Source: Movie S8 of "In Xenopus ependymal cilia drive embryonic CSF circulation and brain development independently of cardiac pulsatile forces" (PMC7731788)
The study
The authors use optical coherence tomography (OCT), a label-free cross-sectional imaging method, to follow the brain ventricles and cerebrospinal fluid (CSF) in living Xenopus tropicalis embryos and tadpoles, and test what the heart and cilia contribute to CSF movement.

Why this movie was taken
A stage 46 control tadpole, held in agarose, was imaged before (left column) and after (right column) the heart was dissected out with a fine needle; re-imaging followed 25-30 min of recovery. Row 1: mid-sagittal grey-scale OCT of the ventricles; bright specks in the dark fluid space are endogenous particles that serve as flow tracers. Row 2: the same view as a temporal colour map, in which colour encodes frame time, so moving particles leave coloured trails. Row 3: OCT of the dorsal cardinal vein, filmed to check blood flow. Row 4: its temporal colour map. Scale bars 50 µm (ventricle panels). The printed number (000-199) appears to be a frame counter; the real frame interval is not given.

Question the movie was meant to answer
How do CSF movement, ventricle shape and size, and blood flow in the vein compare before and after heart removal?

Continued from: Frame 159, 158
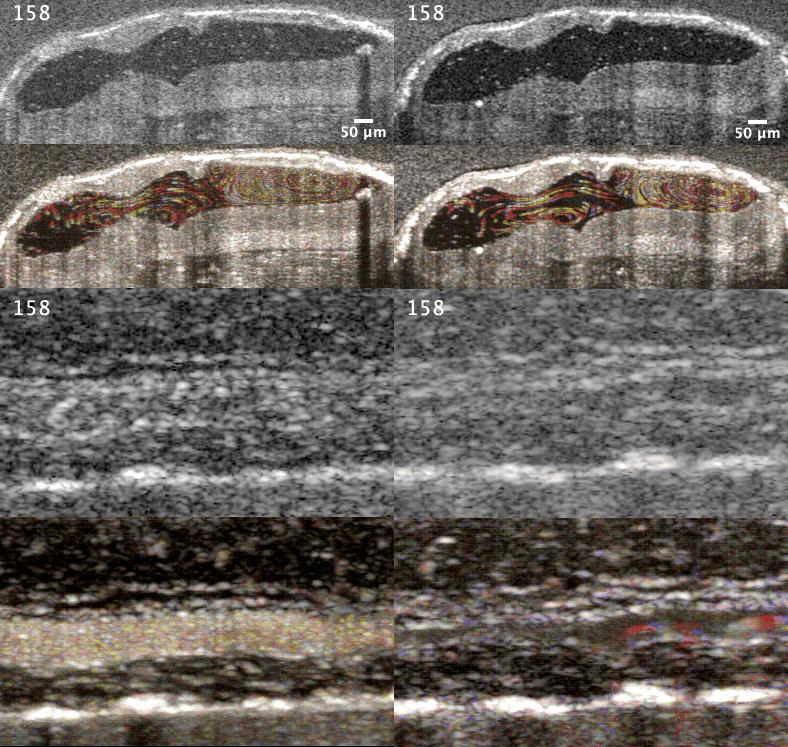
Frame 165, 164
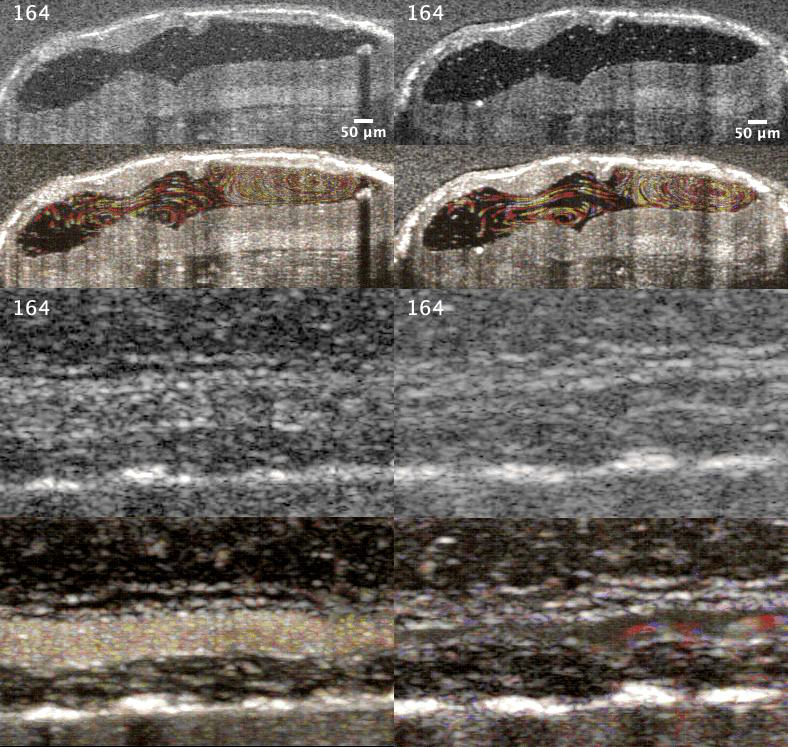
In the intact tadpole, blood cells are carried through the cardinal vein at rising speed after the slow phase. The curved cluster seen at the start does have a successor: in the next frame a fainter version lies one flow-step downstream. The more compact, deeper cluster in that frame arrived from upstream and moves on in turn, so it is a different group of cells. The whole lumen therefore travels as a stream, and the groups change form as cells regroup or leave the plane. In the heartless vein, the broad texture carries over, as expected for stalled blood.

CSF specks remain within unchanged ventricle outlines in both states. Their continuous paths in the fixed trail maps, unlike the intact vein's fine temporal mixture, suggest that CSF moves less per frame than blood. Slow flow is what local ciliary pumping would be expected to produce, although the two recordings may differ in frame interval and magnification.

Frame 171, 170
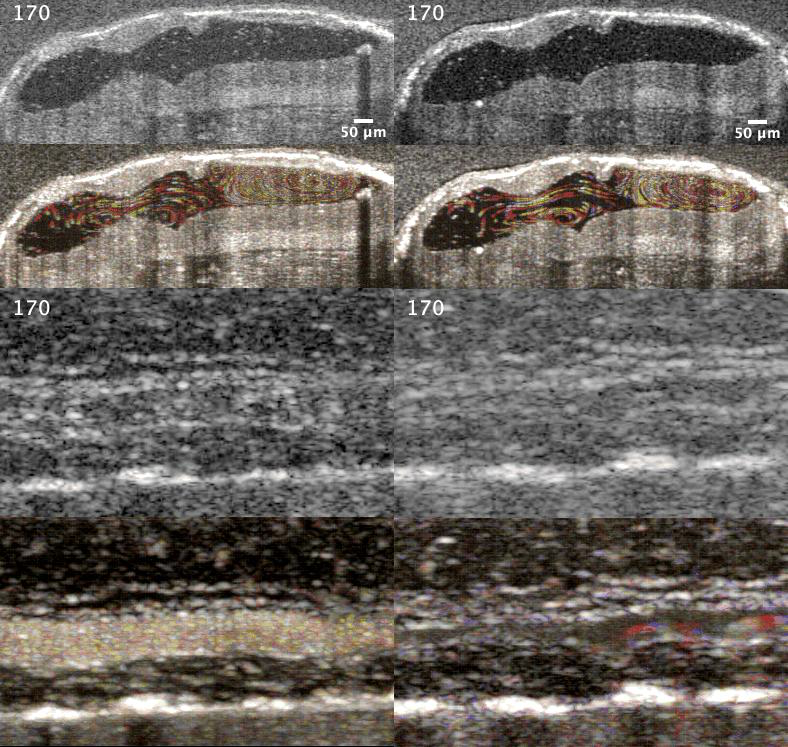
In the intact tadpole, the heart drives blood cells through the cardinal vein near full speed during this stretch, between slow phases. Some bright clusters stand upright across part of the lumen's depth, and the clearest of them reappears in the next frame displaced downstream by the same step as the surrounding grain, still roughly upright. Neighbouring depths in mid-lumen must therefore advance together, and such clusters are probably chance groupings of cells. They appear while flow is fast, so a momentary slowing is not needed to explain their brightness.

After heart removal, the vein's bands and deeper layer carry over without comparable clusters, consistent with stalled blood. CSF tracers again shift within unchanged ventricle outlines in both states, so the heart-independent driver, probably ependymal cilia, keeps working.

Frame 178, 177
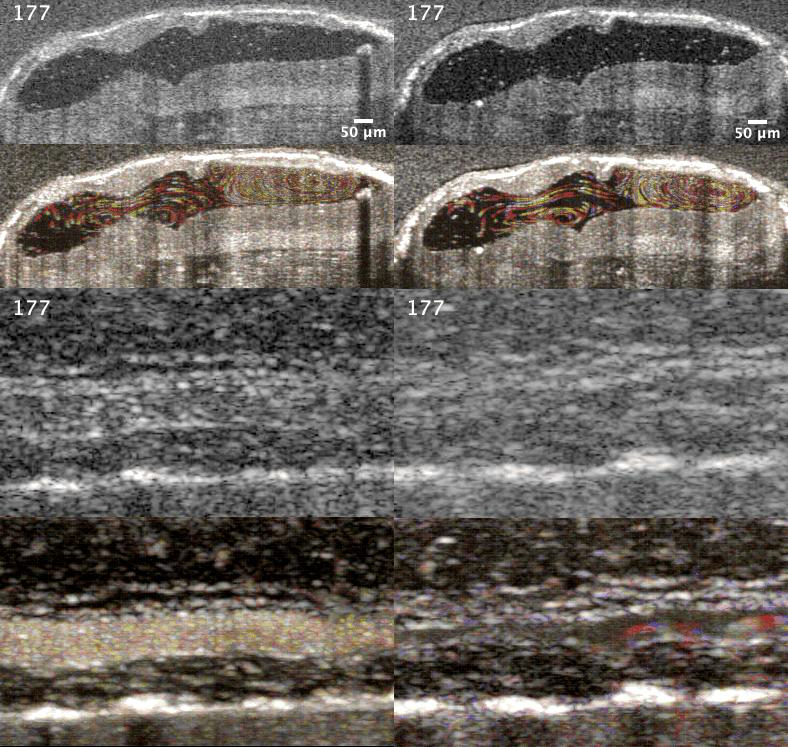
The state is unchanged with and without the heart. In the intact tadpole, blood cells keep streaming through the cardinal vein and have slowed slightly by the end: bright groups in the lumen move one flow-step downstream and change form, while a bright point and the strands along the upper wall stay put. By the end, the streaks along the lumen's deep margin join into a long, thin line at the depth where they have kept recurring. Separate passing cells would not line up in the same place again and again, so this is the deep wall of the vein.

After heart removal, the vein's bands and deeper layer carry over, consistent with stalled blood. CSF tracers are again redistributed within unchanged ventricle outlines in both states, so a heart-independent driver, probably ependymal cilia, continues to work.

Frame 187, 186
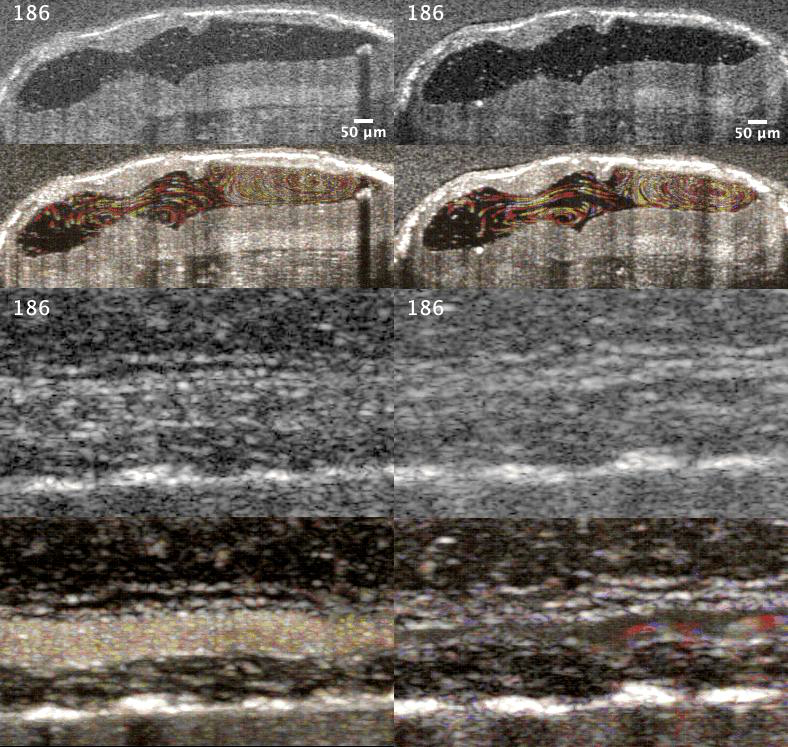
The heart's rhythm appears once more in the intact vein: blood cells slow toward another minimum around 185, again a little over thirty frames after the last, while still moving the same way between steady upper wall strands. The long line along the lumen's deep margin persists, then breaks into short streaks at the same depth. The bright tissue layer beneath, which carries no obvious flow, also brightens and fades patchily while staying in place. Both are fixed structures seen through moving blood, whose shifting shadow and scattering make them flicker.

After heart removal, the vein's bands and deeper layer carry over without comparable renewal, consistent with stalled blood. CSF tracers are again redistributed within unchanged ventricle outlines in both states, so a heart-independent driver, probably ependymal cilia, is still working.

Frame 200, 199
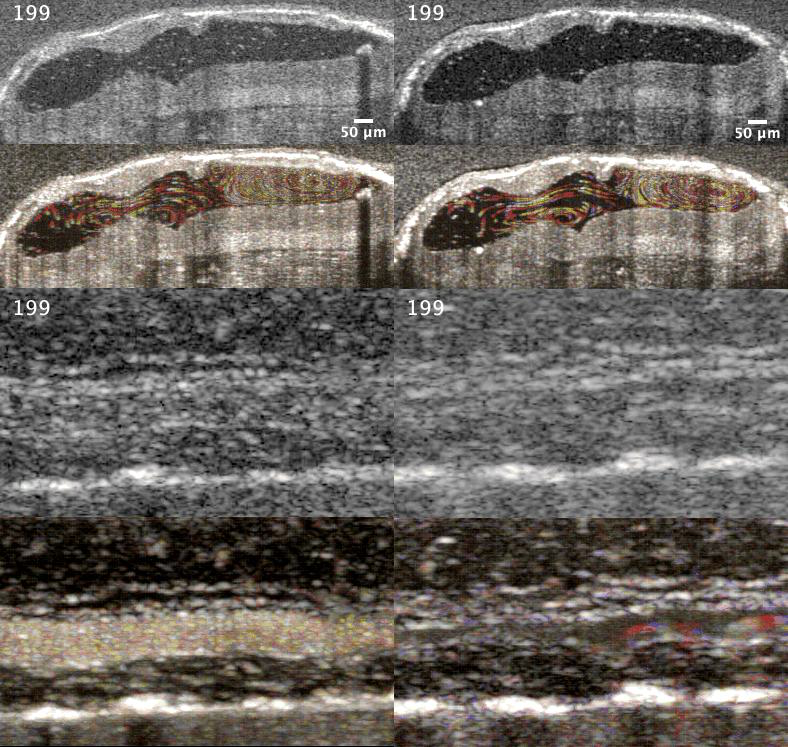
The recording ends as it began, with and without the heart. In the intact tadpole, blood cells regain speed through the cardinal vein after the last slow phase; a loose, rounded bright group moves one flow-step downstream per frame around 195 and then loses its form, while the upper wall strands stay put and the deep wall fades to faint fragments. In the heartless vein, the bands and deeper layer carry over, consistent with stalled blood.

CSF tracers are again redistributed within unchanged ventricle outlines in both states. Over this recording, then, blood flow depends on the heart, while ventricle shape and looping CSF circulation persist for about half an hour without it. The hindbrain loop turns the same way at nearly the same pace, about 3 µm per frame before and after if both were filmed at one rate. Ependymal cilia are the likeliest driver, but testing that would require stopping them. In Xenopus, loss of the cilia regulator foxj1 abolishes the forward flow fields yet leaves a slower hindbrain loop [PMC6470164], so choroid plexus secretion could help there. A small cardiac contribution remains possible.

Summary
The tadpole moves two fluids in different ways: the heart drives blood, while a source that outlasts the heart keeps CSF circulating through the brain ventricles. The two columns show one animal before and after surgery. With the heart in place, blood cells stream one way along the cardinal vein throughout 000-199, crossing about one-twentieth of the imaged length per frame, between fixed wall strands. They slow by about a quarter to a third every 31 frames or so (028, 058, 091, 122, 152, 185) without reversing, probably with the heartbeat. After heart removal, the vein's texture stays in place, apart from a slight creep of one stagnant patch after about 120. A one-frame brightening at 092 affects the whole panel and is an imaging fluctuation. CSF particles keep moving in both states: nested loops in the hindbrain, streams and swirls farther forward. Viscosity would quickly stop flow in such small cavities, so a driver must still be working. Ependymal cilia, known to move CSF in Xenopus and zebrafish, are the likeliest, but they are not resolved here. The ventricle walls hold their outline without visible pulsation.

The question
The movie answers most of this. Midline ventricle area is the same before and 25-30 min after heart removal, about 0.09 mm², and steady within 1% through each recording; only the forebrain-midbrain passage looks taller afterwards (about 40 and 65 µm). Volume was not measured. CSF still circulates: in the hindbrain, particles under the roof move toward the forebrain and those along the floor toward the tail, at a median of about 2.9 µm per frame before and 2.8 µm after, which is no detectable change if the frame interval was the same. Blood flow differs completely: steady, pulsing one-way flow before, and afterwards only a creep of well under one-hundredth of that speed. True speeds, a small cardiac contribution and the identity of the driver remain unresolved, because the frame interval is not given, one animal is shown and cilia were not stopped.

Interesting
1. Venous blood pulses about every 31 frames, yet the ventricle walls and the CSF show no clear matching rhythm, and forebrain and midbrain particles follow equally straight paths before and after surgery. Heartbeat pressure may hardly reach the CSF at this stage. Confidence is moderate, since vein and ventricles are separate recordings. Imaging both together with an independent record of the heartbeat would test this.

2. The hindbrain loop keeps its direction and pace without the heart and stays distinct from the slower forward swirls. In Xenopus, loss of foxj1 abolishes the forward flow fields but only slows this loop [PMC6470164], so choroid plexus secretion may add to ciliary driving. I am fairly sure of the pattern but unsure of the drivers. Stopping cilia and secretion separately in heartless tadpoles would test it.

3. The forebrain-midbrain passage looks taller and the vein narrower after surgery. Lost blood volume could relax the brain wall and empty the vein. Confidence is low, since a different section plane could mimic both. Three-dimensional scans of the same tadpole before and after would help.

